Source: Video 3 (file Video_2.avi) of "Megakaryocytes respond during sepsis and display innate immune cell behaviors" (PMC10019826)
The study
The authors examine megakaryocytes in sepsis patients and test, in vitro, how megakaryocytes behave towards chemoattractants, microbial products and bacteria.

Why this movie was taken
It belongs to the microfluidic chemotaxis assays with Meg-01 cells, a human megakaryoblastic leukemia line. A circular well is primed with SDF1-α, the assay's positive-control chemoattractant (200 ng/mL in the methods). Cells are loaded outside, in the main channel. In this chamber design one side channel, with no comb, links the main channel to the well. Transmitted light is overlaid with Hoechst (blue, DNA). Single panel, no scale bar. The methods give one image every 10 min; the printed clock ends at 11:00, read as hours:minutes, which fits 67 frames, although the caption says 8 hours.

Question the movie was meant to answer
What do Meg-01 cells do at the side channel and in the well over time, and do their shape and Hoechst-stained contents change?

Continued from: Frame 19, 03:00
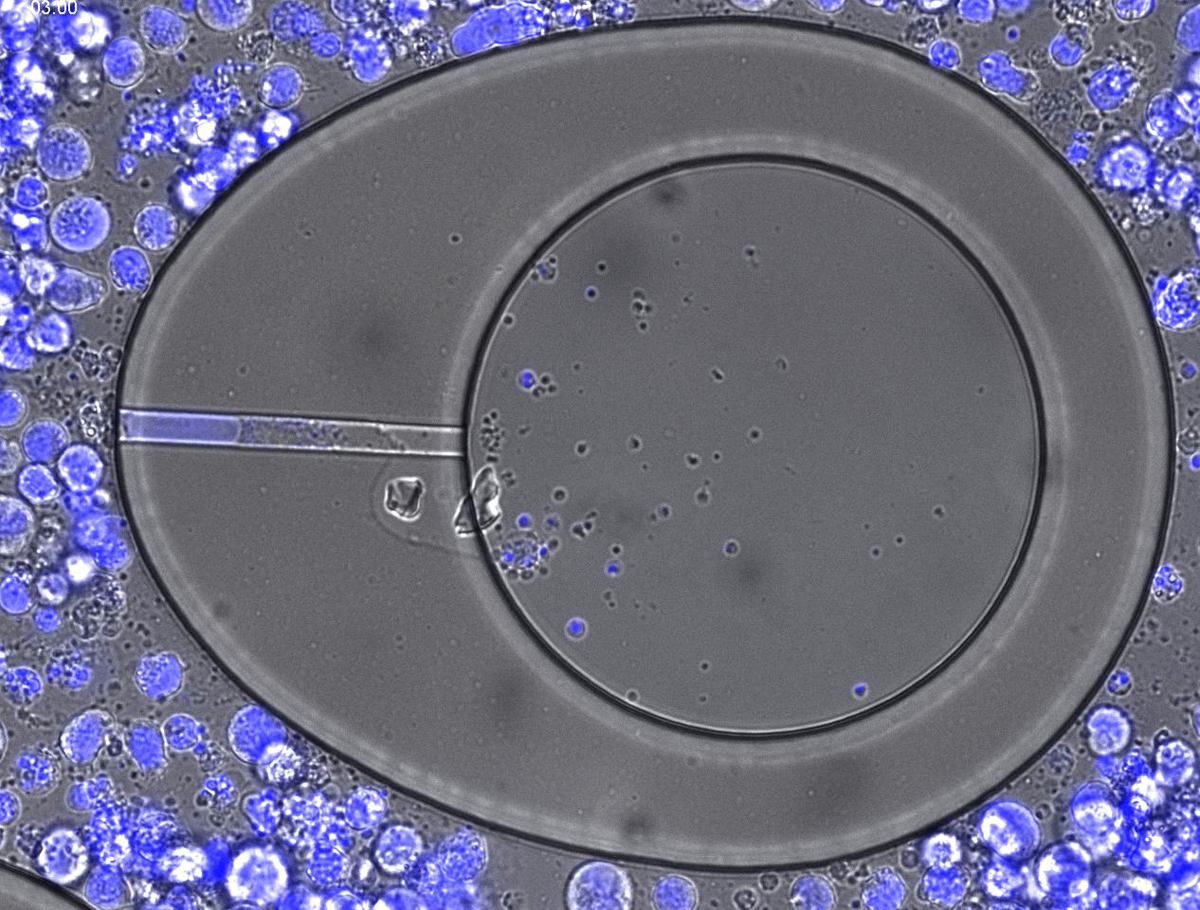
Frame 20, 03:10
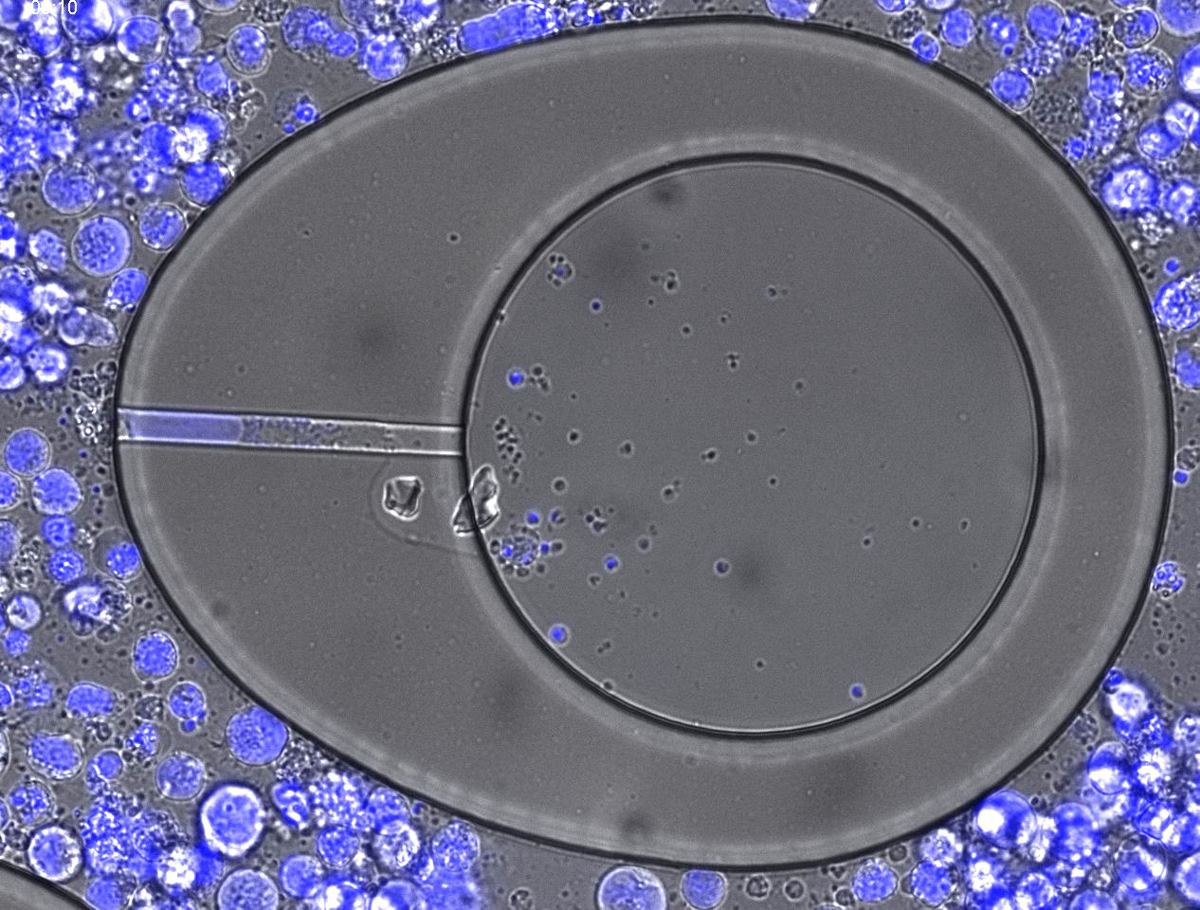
The Meg-01 cell's nucleus has cleared the entrance and almost stalls just inside. A pale gap now separates the mouth from a distinct, rounded rear edge of the Hoechst-stained body, firming up the margin suspected at 03:00. Front and rear each gain only about 1% of the passage, so the nucleus stays about one-third of the passage long. Because Hoechst marks DNA, the pale, granular gap may still hold the cell's trailing cytoplasm, so detachment from the entrance is not proven.

Ahead, Hoechst-positive granules hold at about three-fifths of the passage. The oblique leading margin becomes shorter and steeper near four-fifths, without progress, so its retraction has at least paused. A cell front that has lost drive, with friction along the full nucleus, could explain the slowing.

No neighbour presses on the mouth, so direct contact pushing is unlikely. No intact cell reaches the SDF1-α well, where particles keep shifting individually.

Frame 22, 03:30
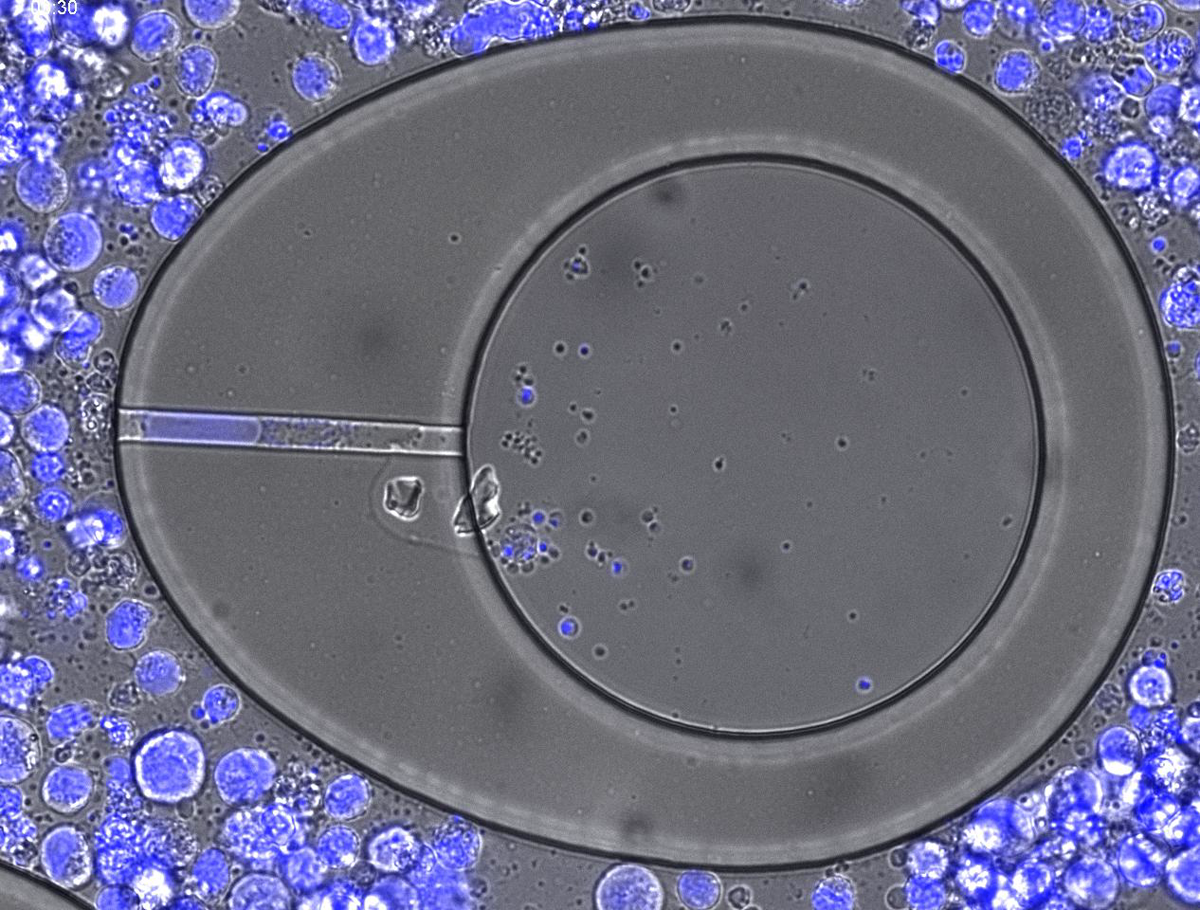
The Meg-01 cell re-extends its front and its nucleus follows, in a stop-and-go manner. For the first 10 minutes neither the nucleus nor the leading edge gains much. In the next 10 the leading edge jumps from about 79% to 88% of the passage, and the Hoechst-stained nucleus moves forward as a unit to just over two-fifths, its length unchanged and the gap behind it widening. No neighbour fills the mouth, so direct contact pushing is unlikely.

Front extension with the nucleus carried forward in the same step is what a protrusion-and-traction cycle would look like. A pressure difference overcoming wall friction could also start such a step, although the front moved about twice as far as the nucleus, so the cell is not sliding rigidly. Hoechst-positive granules between them gain little.

No intact cell reaches the SDF1-α well. A granular cluster near the channel opening drifts inward during that step, perhaps nudged by displaced fluid, but other particles move differently, so flow is unproven.

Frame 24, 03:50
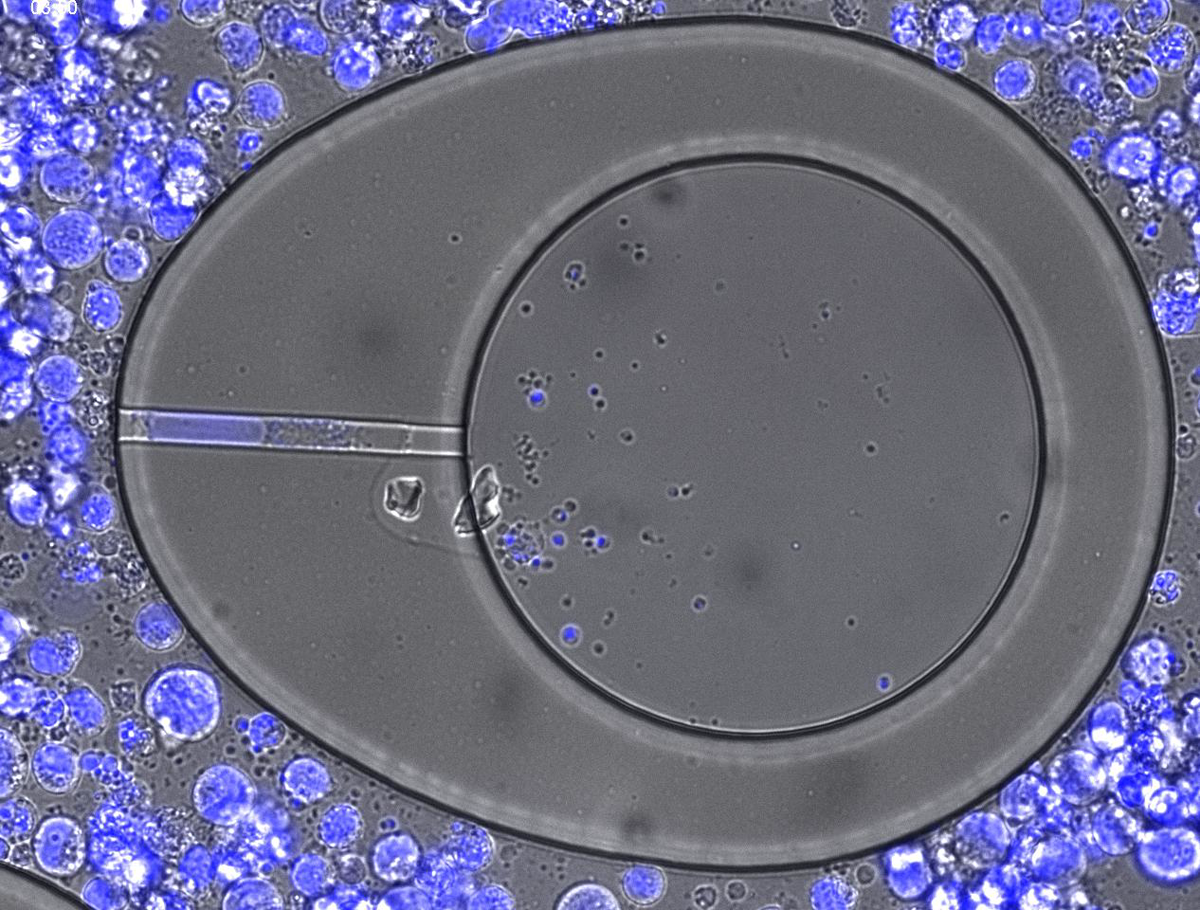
The Meg-01 cell's nucleus takes one more small step and then almost stops, while its leading edge relaxes. The Hoechst-stained body moves slightly deeper in the first 10 minutes, mostly unchanged in length, and the gap behind it widens. The leading edge falls back from about 88% to 84–85% of the passage, so part of the surge at 03:30 was not held.

The cytoplasm ahead of the nucleus is now clearly zoned. Hoechst-positive granules end about two-thirds along the passage, and a nearly clear, Hoechst-poor segment separates them from the transverse leading margin. An organelle-poor zone behind the leading edge is usual in many crawling cells; a large bleb could look similar.

Outside, neighbouring cells shift together along the wall, mostly during the first 10 minutes. Bulk fluid movement could therefore contribute to the step, although shared timing is weak evidence. No intact cell reaches the SDF1-α well, where particles still drift in mixed directions.

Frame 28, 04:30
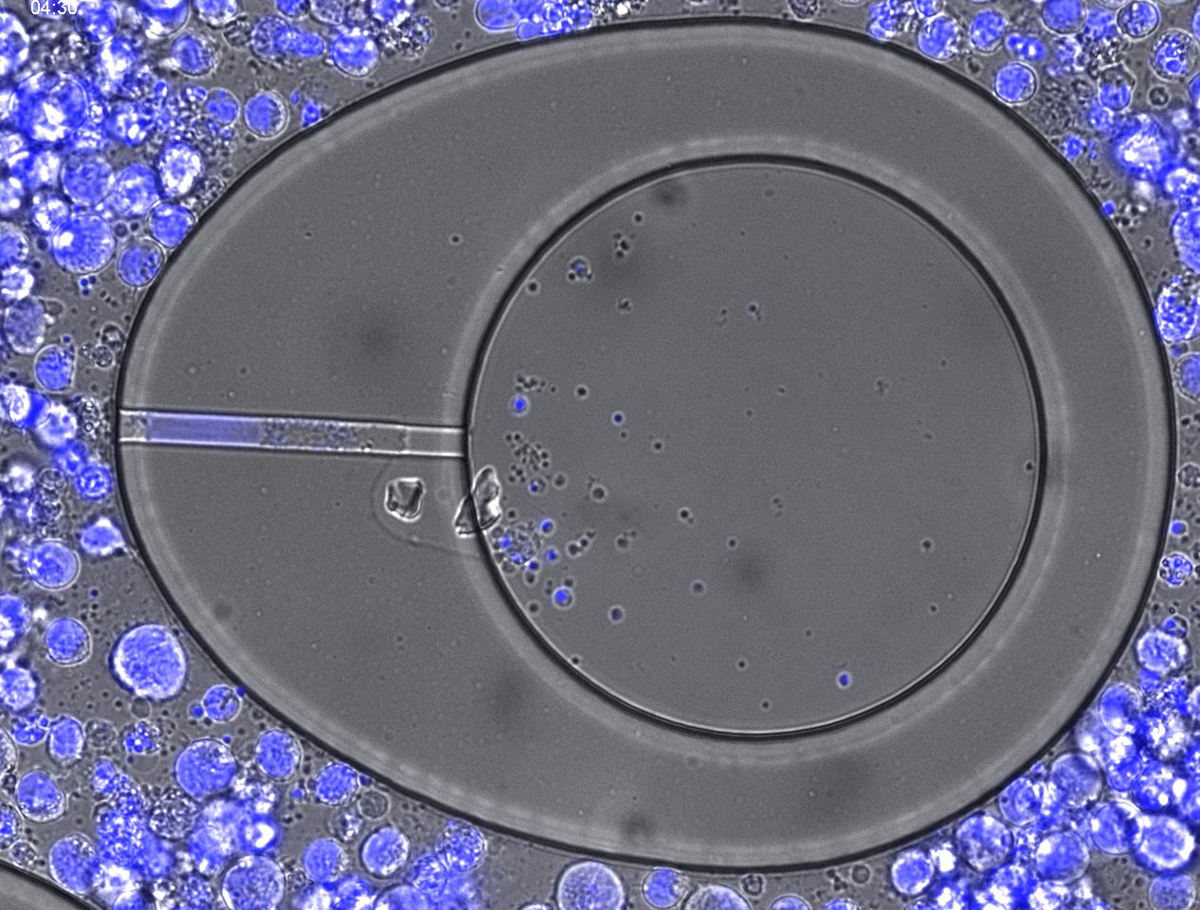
The whole Meg-01 cell has stalled in the side channel. Its nucleus and its leading edge, 42–43% of the passage ahead, stay almost fixed for the whole 40 minutes; both slip back by about 1% near 04:10 and then hold. Because they slip and hold together, the two ends behave as one mechanically linked body. This pause is longer than those at 03:10 and 03:50. Cells outside keep shifting along the wall meanwhile, so movement out there is not enough to drive it. Weak traction or wall friction could hold the cell, and polarity toward SDF1-α may have faded.

The cytoplasm is not frozen. The boundary between granular and clear zones becomes indistinct, and granules, including one dark particle, spread forward into the clear segment behind the fixed leading margin. Granules stay behind that margin, which suggests an intact cell front.

Outside, a very large Hoechst-filled cell turns oval, then angular, then nearly round again without dividing, suggesting active cortical contraction or rotation of an uneven cell. No intact cell reaches the well.

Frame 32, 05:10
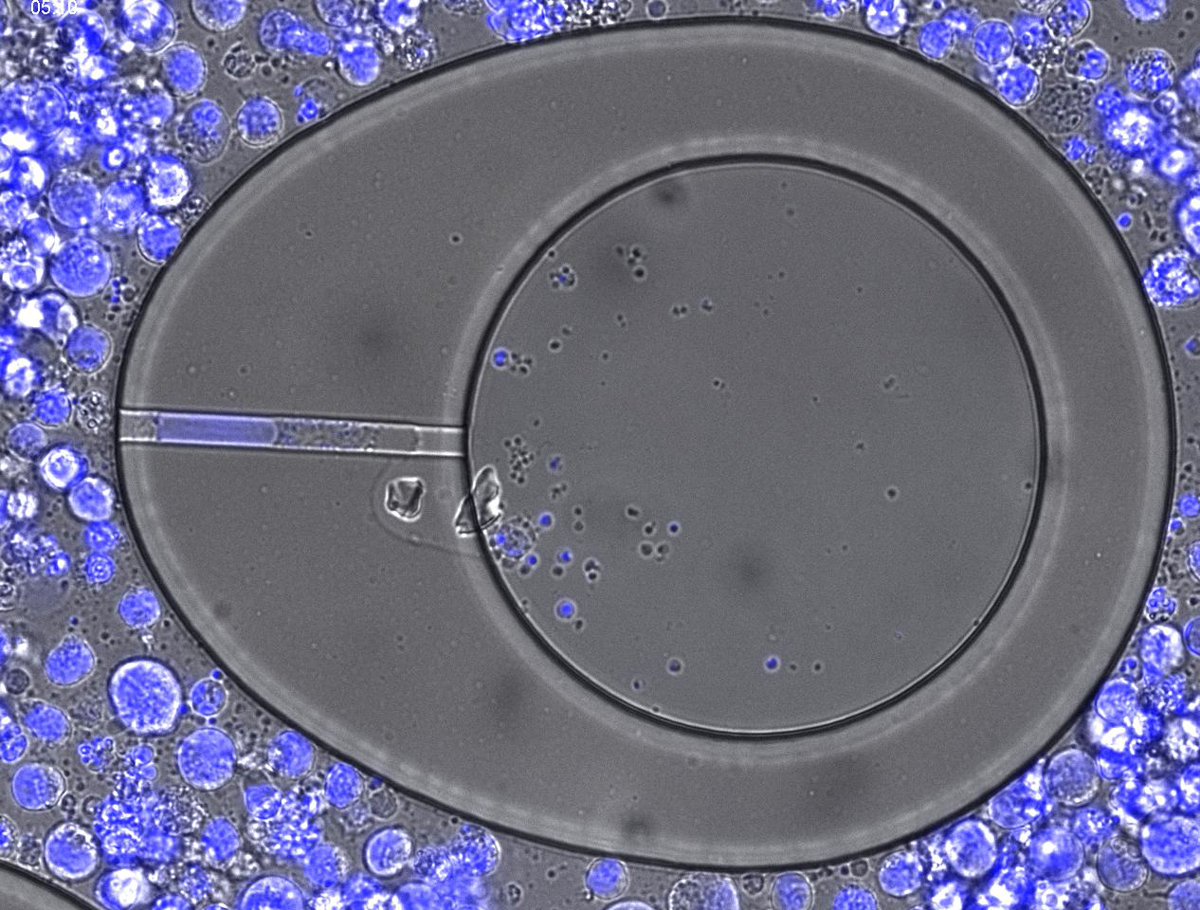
The Meg-01 cell has left its stall and is creeping deeper into the side channel as one unit. The front of its nucleus goes from about 41% to 45% of the passage and its leading edge from 83% to 87%, so the distance between them stays at 42%. The rear of the nucleus clears the mouth by a similar amount. The move starts almost imperceptibly, is fastest in the third 10 minutes, then slows, so the 04:30 stall was a long pause rather than a permanent arrest.

Equal movement of nucleus and leading edge strongly suggests one connected cell rather than one cell pushing loose debris, which should compress or leak. Renewed traction toward SDF1-α, or a small pressure difference overcoming wall friction, would look the same. No neighbour fills the mouth, which again argues against contact pushing.

Outside, the very large Hoechst-filled cell briefly becomes broad and indented, then rounds up undivided while drifting along the wall with its neighbours. Active cortical contraction or jostling could explain this. The well still gains no intact cell.

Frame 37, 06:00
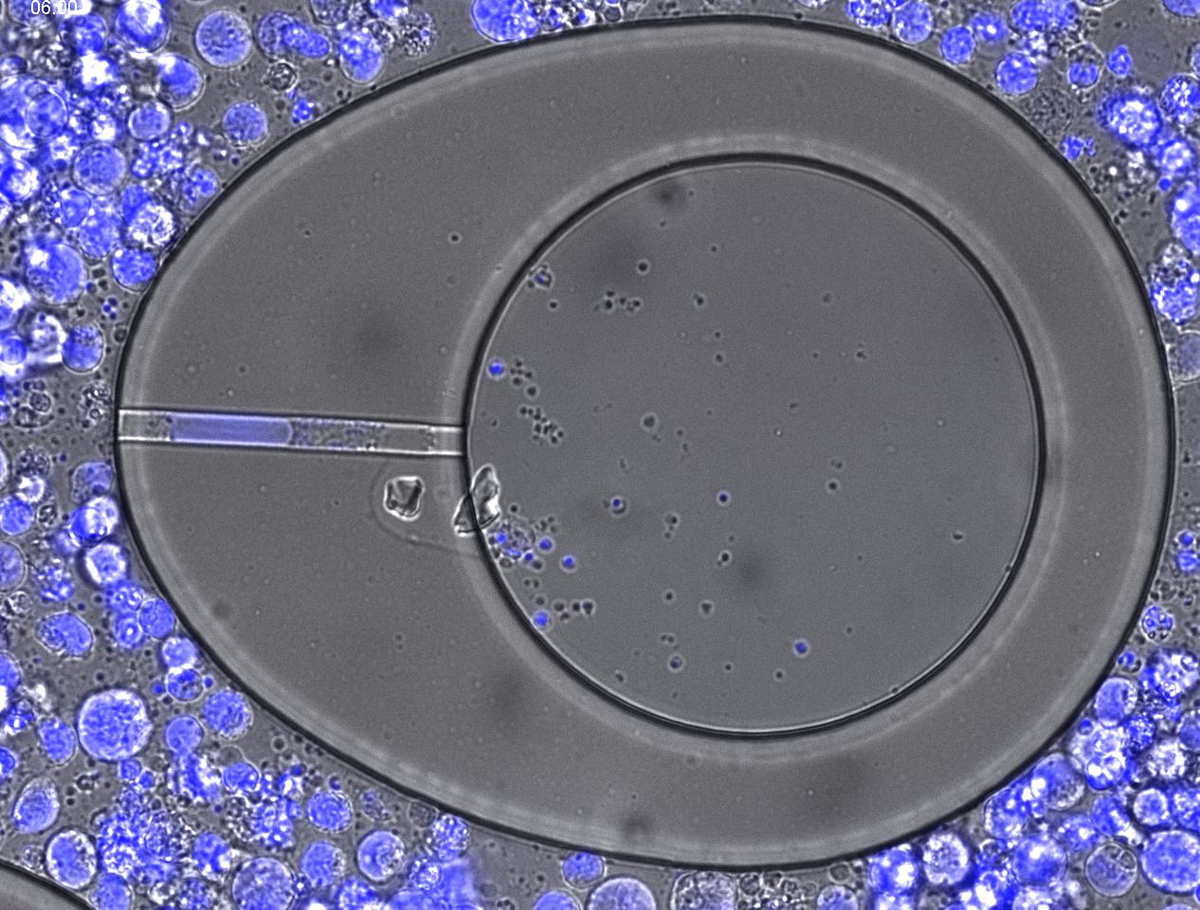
The Meg-01 cell has shifted from stop-and-go movement to slow, nearly continuous creeping. Over 50 minutes its Hoechst-stained nucleus advances from about 45% to nearly halfway along the side channel, and its leading edge goes from 87% to nearly 92%, so the cell front keeps its lead. The nucleus barely changes length, and its rear follows. Weak, sustained traction toward SDF1-α could do this, but so could a small, steady pressure against wall friction. Cells outside shift back and forth while this cell keeps moving forward, so it is not simply following the crowd.

Behind the nucleus, granular, mostly Hoechst-poor material trails in the lengthening space. It may be the cell's rear cytoplasm being stretched, or debris carried in. The separate granular cluster now sits beside the mouth without following, supporting the idea that it was detached debris.

Outside, the very large cell again becomes angular and indented, then rounds up undivided, suggesting a soft, reversible cortex. No intact cell enters the well, where particles still drift in mixed directions.

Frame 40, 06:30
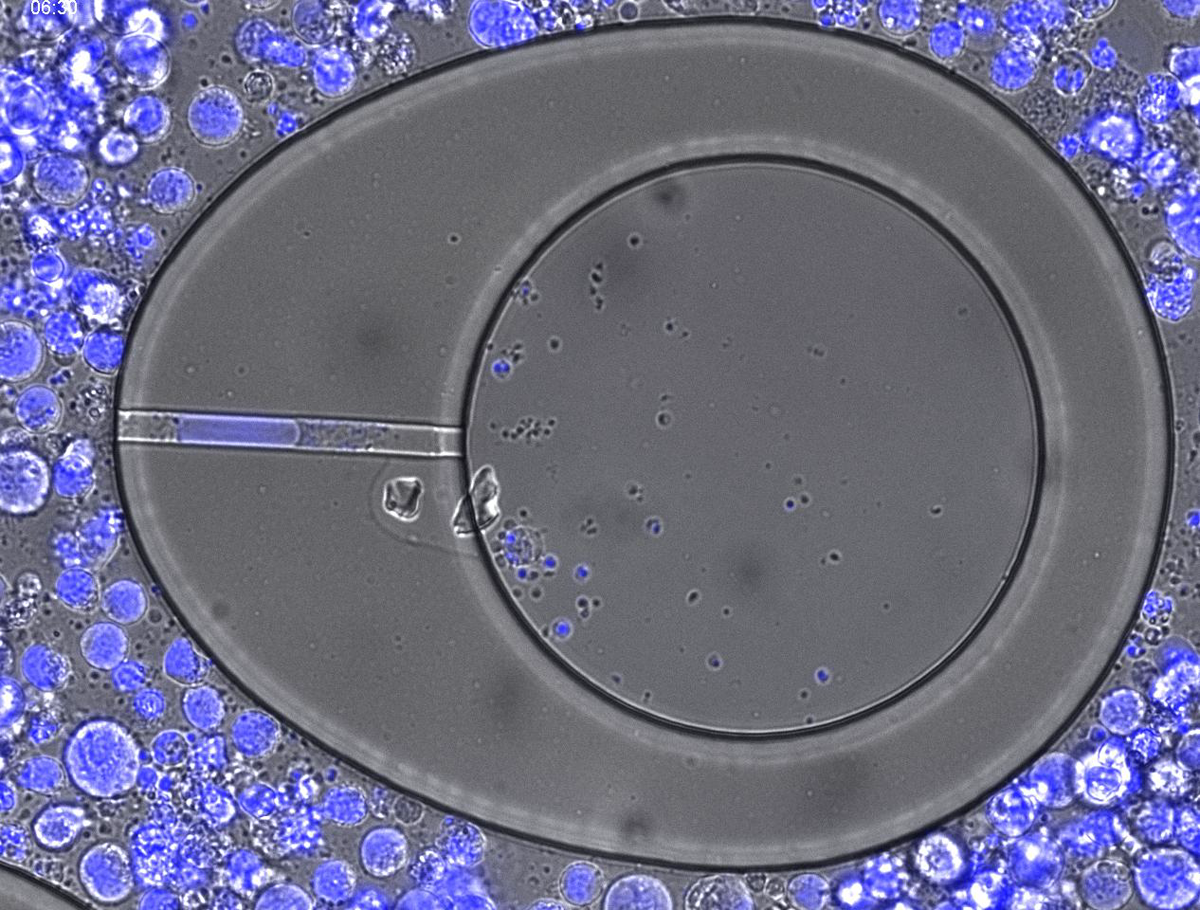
The Meg-01 cell continues its slow creep toward the SDF1-α well, with no switch to faster crawling. Its nucleus edges just beyond halfway, and the leading edge moves from nearly 92% to about 94% of the passage at almost the same pace, so nucleus and front remain coupled. The nucleus itself is blunt, with Hoechst stain up to its rounded cap, but it is not the cell's front: granular cytoplasm and then a clear zone extend ahead to a transverse margin that spans the channel.

This broad, channel-filling front lacks the folds seen during entry. Slow adhesion-independent crawling in confinement, known from other cells, can look similarly smooth; slow pushing also remains possible. Small particles stay close behind the nucleus and may lie in trailing cytoplasm or be debris in following fluid.

Outside, cells, including the very large rounded one, slide along the wall away from the entrance while the cell moves inward, again arguing against crowd pressure. No intact cell enters the SDF1-α well, where particles reverse direction and clusters rearrange, consistent with passive drift.

